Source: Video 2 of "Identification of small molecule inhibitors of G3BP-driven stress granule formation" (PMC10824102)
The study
The authors designed small molecules to bind a pocket in the NTF2L domain of G3BP1/2, RNA-binding proteins central to stress granules (cytoplasmic RNA-protein condensates), and test what these compounds do in vitro and in cells under stress.

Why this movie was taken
It is part of the preincubation experiments, testing one compound, G3Ib, at several doses. Human U2OS cells stably expressing G3BP1-GFP (green, reports where G3BP1 is) were incubated for 20 min with vehicle or G3Ib, then exposed to 500 µM sodium arsenite, an oxidative stress, with the compound still present. Four panels, left to right: 0 (DMSO vehicle), 5, 20 and 50 µM G3Ib, as labelled. Live spinning-disk confocal imaging with a 60× oil objective began immediately after arsenite was added, one image per minute; the printed clock runs from 0 to 30 min. No scale bar is visible in the frames supplied.

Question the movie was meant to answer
How is G3BP1-GFP distributed in the cells over 30 min of arsenite exposure, and does this differ, in extent or timing, between the doses of G3Ib?

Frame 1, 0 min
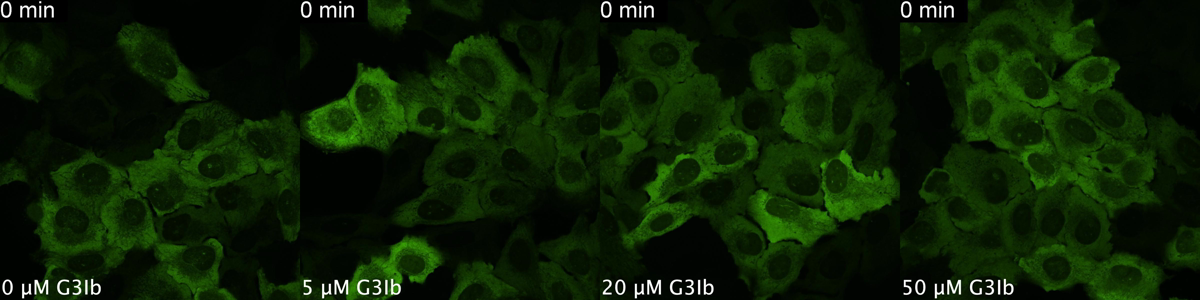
These U2OS cells hold G3BP1 dispersed through the cytoplasm, the resting state from which stress granules would assemble. G3BP1 dimerizes through its NTF2L domain and binds RNA through its other end; a pocket in NTF2L also docks, one at a time, partners such as Caprin-1 and USP10, which promote and oppose condensation respectively (PMC10170197). In other work, arsenite activates the kinase HRI, which phosphorylates eIF2α and blocks translation initiation (PMC5344523). Ribosomes then run off, and the exposed mRNA lets G3BP1 crosslink it into condensates. G3Ib is designed to occupy the NTF2L pocket, so the dose series tests whether that contact is needed for G3BP1 to condense, and how quickly.

Arsenite has only just arrived, and translation has probably not yet collapsed. In all four panels G3BP1-GFP fills the cytoplasm out to the ruffled cell margins, is much weaker in the nuclei, and forms no obvious cytoplasmic granules. Twenty minutes of G3Ib alone, even at 50 µM, has therefore neither induced visible granules nor grossly relocated G3BP1. Several nuclei, at every dose, contain small spots, streaks or hazy rounded bodies; envelope folds or pre-existing nuclear bodies could produce them, and their identity is unknown. They are not stress granules, which are cytoplasmic. Expression varies widely between neighbouring cells, which matters because G3BP1 concentration itself influences condensation.

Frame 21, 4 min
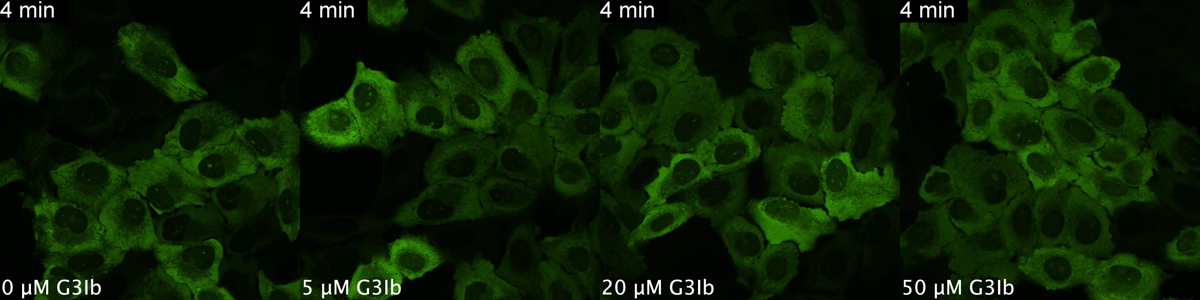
G3BP1 is still dispersed in every panel four minutes into arsenite, with no distinct cytoplasmic granules even in vehicle cells, although one vehicle cell at the edge of the cluster is becoming faintly textured near its margin. The system is probably still in its lag: arsenite must enter, HRI must phosphorylate enough eIF2α, and ribosomes must run off before free mRNA reaches the level at which G3BP1 condenses. Because the control has barely responded, the smooth cytoplasm at 5, 20 and 50 µM G3Ib says nothing yet about inhibition. The brightest cells have not condensed either, so high G3BP1-GFP alone is not enough this early.

The cells do move. At 20 µM, a dim cell pulls back its thin margin from its neighbours between 3 and 4 min, opening a gap, while its G3BP1 stays diffuse. This may be ordinary lamellar retraction or an early stress effect, though a slight focus shift could exaggerate it; one cell cannot show a drug effect. Most nuclear spots and streaks persist from before arsenite, and a few look slightly sharper; whether arsenite acts on them cannot yet be told.

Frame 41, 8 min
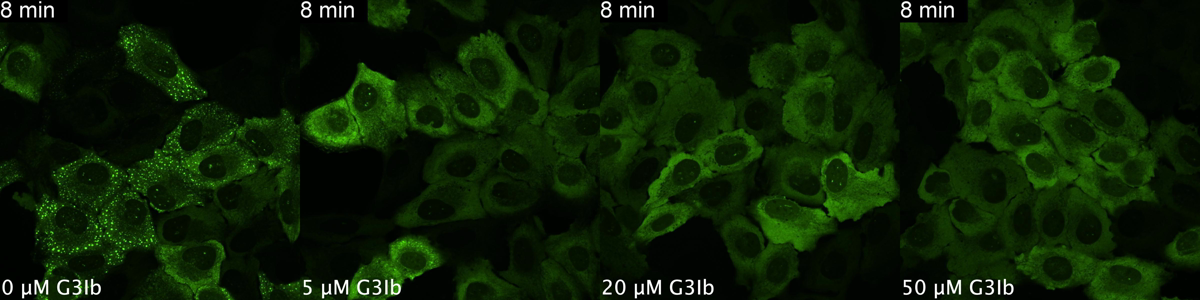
Vehicle cells have crossed the condensation threshold: G3BP1 leaves its dispersed state and gathers into granules throughout the cytoplasm. One cell at the edge of the cluster leads, finely grainy at 5 min and clearly granular at 6 min; its neighbours and the isolated elongated cell follow at 7 min, and most of the well-expressing cells are studded by 8 min. Granules appear across a cell within a minute or two and then keep gaining G3BP1, as expected if rising free mRNA meets a sharp G3BP1-RNA threshold. A fairly bright cell low in the cluster still looks mostly diffuse, so expression alone does not set the timing; arsenite uptake or eIF2α phosphorylation probably varies too.

With the control responding, the treated panels become informative. G3BP1 stays diffuse in the cytoplasm at 20 and 50 µM, and largely so at 5 µM, where a few bright cells show faint graininess at their edges. G3Ib therefore at least delays condensation. NTF2L pocket occupancy could explain this, but G3BP1-GFP alone cannot exclude weaker upstream stress signalling.

Inside some nuclei at every dose, hazy or weak G3BP1-GFP bodies meanwhile sharpen into brighter spots. This happens before the cytoplasm condenses at 20 and 50 µM, so those cells are probably already responding to arsenite. What the nuclear bodies are is unknown.

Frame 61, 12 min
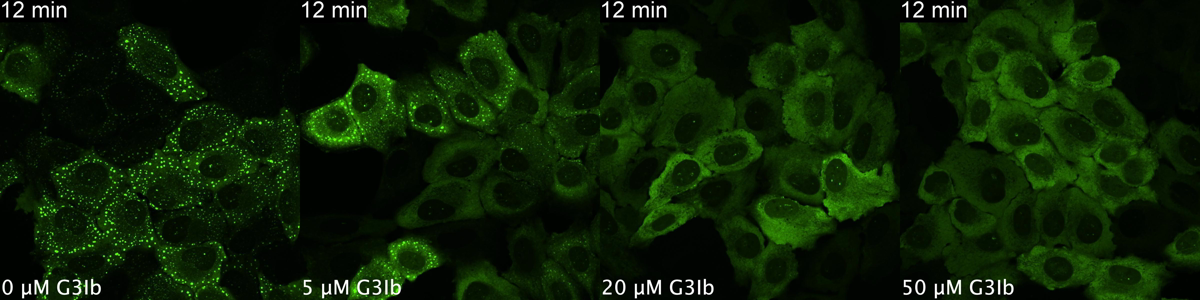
Vehicle cells move from forming stress granules to growing them. The late-responding bright cell low in the cluster fills with granules by 9–10 min, and very dim neighbours show tiny ones by about 9 min, so low G3BP1-GFP does not prevent condensation here. In cells that switched early, the many fine granules grow larger and brighter while the cytoplasm between them darkens. Granules are probably recruiting dispersed G3BP1-RNA and fusing, though one image per minute cannot resolve most individual fusions.

At 5 µM, G3Ib proves to delay condensation rather than block it: bright cells turn grainy at 9 min and carry distinct granules by 10–11 min, roughly 3–4 min behind vehicle. Expression does not decide who escapes. By 12 min several dim cells in the crowded group also hold small, clear puncta, while somewhat brighter cells beside them remain smooth. Stress strength, compound uptake or total G3BP1 may differ between neighbours, but this is a guess.

At 20 and 50 µM, G3BP1 stays essentially dispersed in the cytoplasm, even in the brightest cells. The first faint specks now show at 20 µM, where two moderately bright cells meet. The effect is dose-dependent so far.

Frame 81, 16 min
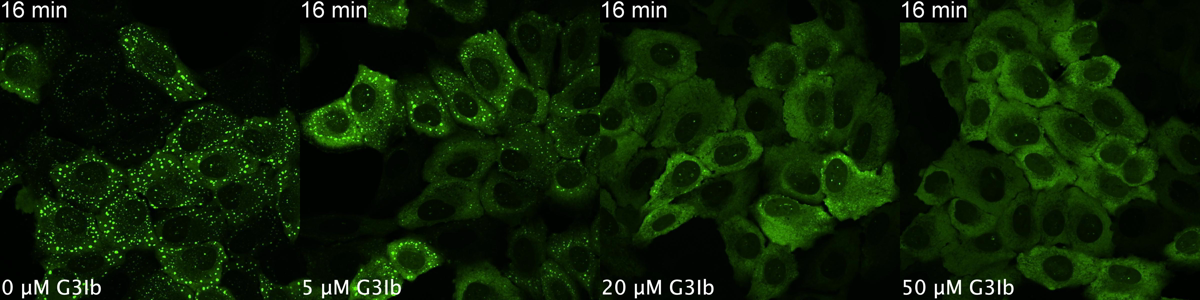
Vehicle cells now mostly mature their stress granules: in the cells that switched early, granules become fewer, larger and brighter, probably through fusion and continued recruitment of G3BP1-RNA, while the cytoplasm between them stays dark.

At 5 µM G3Ib, condensation spreads. Dim cells in the crowded group carry well-formed puncta by 14 min, while somewhat brighter cells beside them only begin to turn finely grainy by 16 min. In the brightest cells, granules persist and enlarge modestly, yet much G3BP1 remains diffuse between them. Pocket occupancy may raise the G3BP1-RNA threshold, leaving a larger uncondensed pool, though high expression alone could also exceed the available mRNA.

At 20 µM, G3Ib now proves to delay condensation rather than abolish it. Small, discrete puncta appear by 13–14 min in a pair of moderately bright neighbours and in two dimmer cells on the other side of the group, about 6–7 min behind most vehicle cells. The very brightest cells follow with puncta along the rim of cytoplasm around the nucleus. Most G3BP1 in all of them stays dispersed.

At 50 µM, G3BP1 remains largely dispersed. Two adjacent cells draw in their margins and become compact, and their cytoplasm turns faintly grainy. The dose order holds.

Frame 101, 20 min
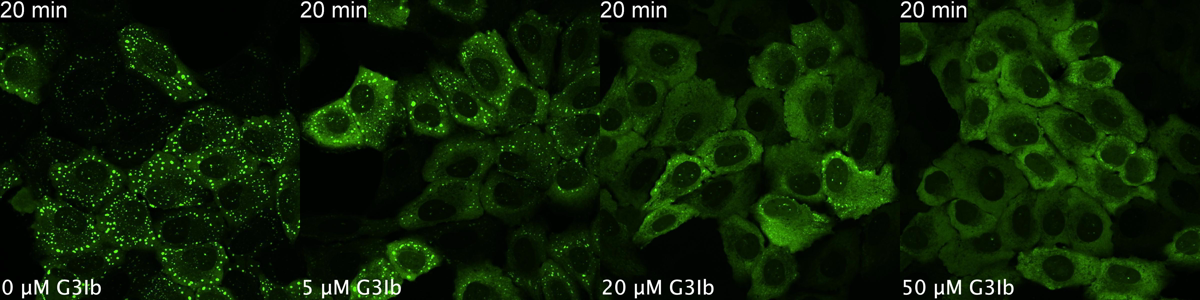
At 20 µM G3Ib, condensation strengthens in cells that have already begun. Puncta in the moderately bright pair and in dimmer neighbours become clearer, and by 17–18 min the brightest cells carry sharp small granules. Condensation stays partial and patchy: granules collect around the nucleus and near some margins, while most G3BP1 remains dispersed. Two of the brightest neighbours draw apart as granules sharpen along their facing edges; retraction may concentrate cytoplasm there, but the link is a guess. Brightness again fails to predict order, because moderately bright and dim cells condensed no later than the brightest ones.

At 5 µM, more of the intermediate cells turn granular, still with a substantial diffuse pool. Vehicle granules coarsen only slightly, suggesting that assembly is nearing a plateau.

At 50 µM, the block is not absolute. The two compact neighbours gather G3BP1 into discrete puncta in the narrow cytoplasm around their nuclei from about 18 min, and a few cells at the margins of the group become speckled by 20 min. These are probably small stress granules, although G3BP1-rich cytoplasm squeezed between organelles could contribute. Most of the group stays diffuse. Delay and extent thus both scale with dose so far, as expected if more occupied NTF2L pockets raise the condensation threshold.

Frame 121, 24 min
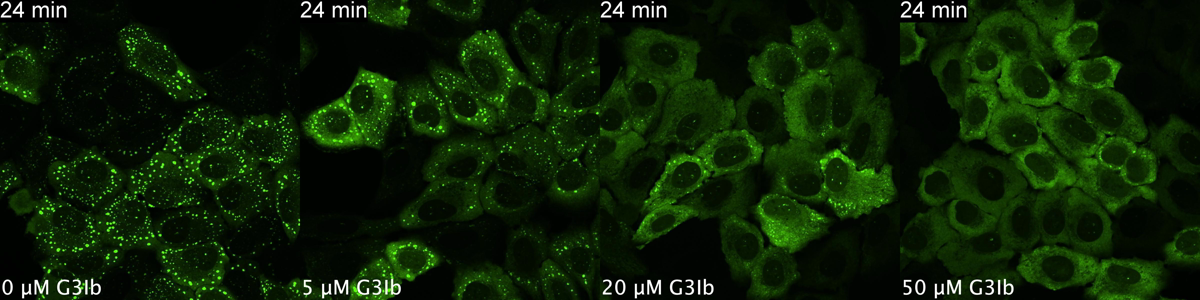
At 20 µM G3Ib, G3BP1 continues to condense, but as a slow spread within each cell over ten minutes or more, whereas vehicle cells completed most of the change in about five. In the two bright neighbours, granules at the facing margins grow brighter and slightly larger. From about 21 min, new puncta also speckle cytoplasm away from those margins, so local concentration by retraction cannot be the whole explanation. A large flat cell that had stayed smooth also begins to show fine puncta. Much G3BP1 still fills the space between granules. The cells probably hover near the condensation threshold, with G3BP1-RNA clusters growing slowly because many NTF2L pockets remain occupied, although a slower rise in free mRNA would look similar.

At 5 µM, granules coarsen modestly and the bright cells keep a large diffuse pool. Vehicle granules change little, supporting a plateau.

At 50 µM, puncta in the compact pair grow brighter and sharper, and those in the speckled cells at the margins of the group become clearer. The large, dimmer cells low in the group stay smooth. Condensation is therefore still advancing in a minority of cells about 16 min after vehicle cells switched, and remains less at 50 than at 20 µM.

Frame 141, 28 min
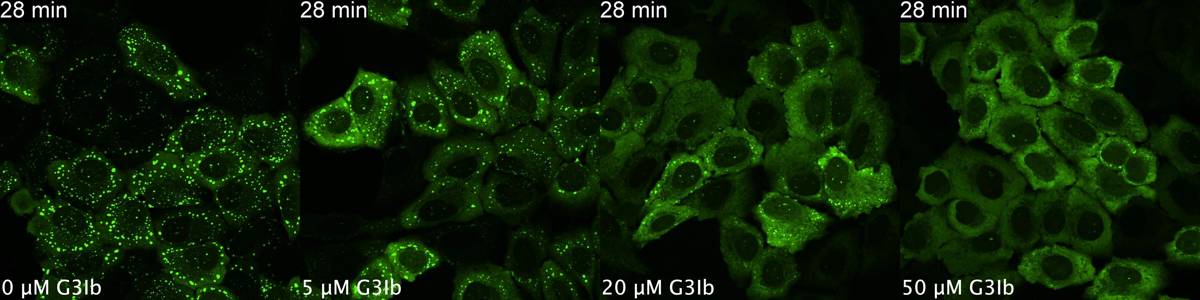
At 50 µM, G3Ib still holds most G3BP1 dispersed, but condensation keeps creeping up. The compact neighbours retain discrete puncta in the narrow cytoplasm around their nuclei, and the speckled cells at the margins of the group become slightly more granular. Only a second granule marker would settle how much of this is stress granule and how much is G3BP1-rich cytoplasm squeezed between organelles. Other cells, including similarly bright ones, show only faint graininess, and the large dimmer cells low in the group stay smooth, so G3BP1-GFP level alone again fails to predict escape. The pair took on its compact shape during the arsenite exposure, so stronger stress or the contraction itself may have helped them condense, but this is a guess.

At 20 µM, the bright cells become slightly more granular while keeping a large diffuse pool, and fine puncta become clearer in some dim and flat neighbours. The 5 µM and vehicle cells barely change, consistent with a plateau. The order still holds about 20 min after vehicle cells switched, although 20 and 50 µM now differ less in extent than in timing.

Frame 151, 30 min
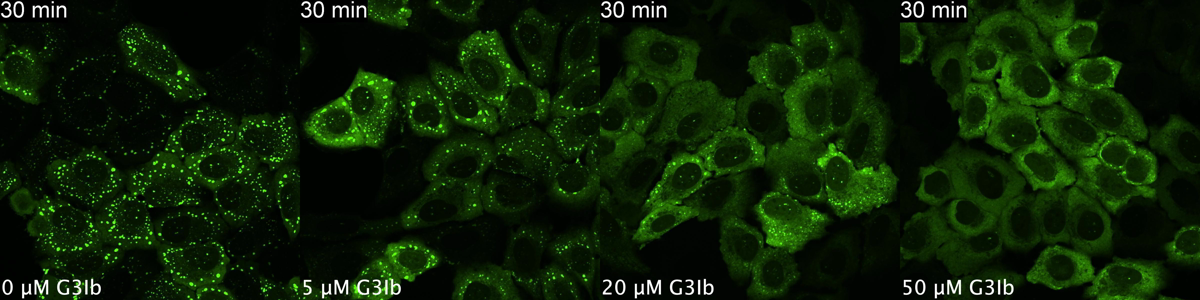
The cells end the half hour with G3BP1 partitioned much as it was at 28 min, so the dose order holds and G3Ib's effect is not just a short delay that every cell outgrows. Vehicle cells keep bright granules in depleted cytoplasm, consistent with a plateau. At 5 µM, granules coexist with a larger dispersed pool in the bright cells, and at 20 µM the responders stay partly condensed, with no clear new recruits.

At 50 µM, the compact neighbours retain their perinuclear puncta and several cells at the margins of the group stay speckled, while the large dimmer cells remain smooth. Some of the mottling is dark gaps, probably organelles excluding G3BP1, rather than granules. By a rough measure, puncta cover about 24, 17, 6 and 5% of the cytoplasm from vehicle to the highest dose, so 20 and 50 µM end close together.

Across the movie, G3Ib both postpones condensation and limits its extent, as expected if NTF2L occupancy raises the G3BP1-RNA threshold. Whether eIF2α phosphorylation and translational arrest were equal at all doses remains untested here, as does whether 50 µM cells would eventually condense.

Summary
G3BP1 dimerizes through NTF2L and binds RNA. In other work, arsenite activates HRI, eIF2α phosphorylation stops initiation, and ribosome-free mRNA lets G3BP1 condense into stress granules. In every panel, G3BP1 begins dispersed in the cytoplasm and remains so at 4 min. Vehicle cells then switch, mostly at 6–8 min, with later responders following by about 10 min. In early responders, many small granules become fewer, larger and brighter by 16 min as the cytoplasm between them darkens, probably through recruitment and fusion, then approach a plateau by about 20 min.

With 5 µM G3Ib, distinct granules appear in bright cells at 10–11 min and in several dim cells by 12 min, then spread to others by 20 min. At 20 µM, discrete puncta appear by 13–14 min in several cells, the brightest cells carry sharp granules by 17–18 min, and condensation stays partial. At 50 µM, G3BP1 stays mainly dispersed to 30 min, although two compact cells hold perinuclear puncta from about 18 min and several cells at the margins of the group become speckled from about 20 min. G3Ib probably raises the G3BP1-RNA condensation threshold.

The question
Arsenite moves G3BP1-GFP from dispersed cytoplasm into granules, and G3Ib delays and limits this with dose. At 8 min, most well-expressing vehicle cells have granules while treated cells remain largely diffuse. At 16 min, 5 µM cells are granular in part, several 20 µM cells carry puncta, and 50 µM cells are almost entirely dispersed. The order persists to 30 min, when puncta cover roughly 24, 17, 6 and 5% of the cytoplasm from vehicle to 50 µM; the two highest doses end close together and differ more in timing than in final extent.

The movie answers this clearly for these fields, but only partly in general: it shows one field per dose, without replicates. It cannot itself show whether NTF2L occupancy is the cause, whether upstream stress was equal, or what happens after 30 min. In the study's companion movie, cells given the inactive enantiomer G3Ib′ condense at about 6–8 min at every dose, which argues against a general solvent or compound-load effect.

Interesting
Cells at one dose respond at different times, and G3BP1-GFP brightness does not predict the order: at 5 µM, some dim cells condense before brighter neighbours, and at 20 µM moderately bright and dim cells condense no later than the brightest. Total G3BP1, compound uptake or stress strength may differ. I am confident of the variation, not its cause; single-cell tracking followed by staining for total G3BP1/2 and phospho-eIF2α would test it.

Bright cells at 5 and 20 µM keep much G3BP1 dispersed beside granules. Partial pocket occupancy could raise the saturation concentration, or mRNA could be limiting. The coexistence is clear, the mechanism a guess; measure dilute-phase G3BP1 across expression levels, with a pocket mutant and puromycin labelling of translation.

At 20 µM, early granules gather around nuclei and near cell edges, and later along the facing margins of two separating cells; at 50 µM, the clearest puncta form in two cells that contract. Local RNA or cytoplasmic crowding could favour condensation there. I am moderately sure of the pattern in these few cells; three-dimensional imaging with poly(A) RNA and volume markers, in many cells, would test it.

Small nuclear G3BP1-GFP bodies sharpen in some cells at every dose from about 4–10 min, before the cytoplasm condenses at 20 and 50 µM. This suggests that arsenite reaches treated cells and that these bodies do not need the step G3Ib blocks. I am confident of the change in several nuclei, not of what the bodies are; co-staining for PML and other nuclear-body markers, with an arsenite-free control, would test it.

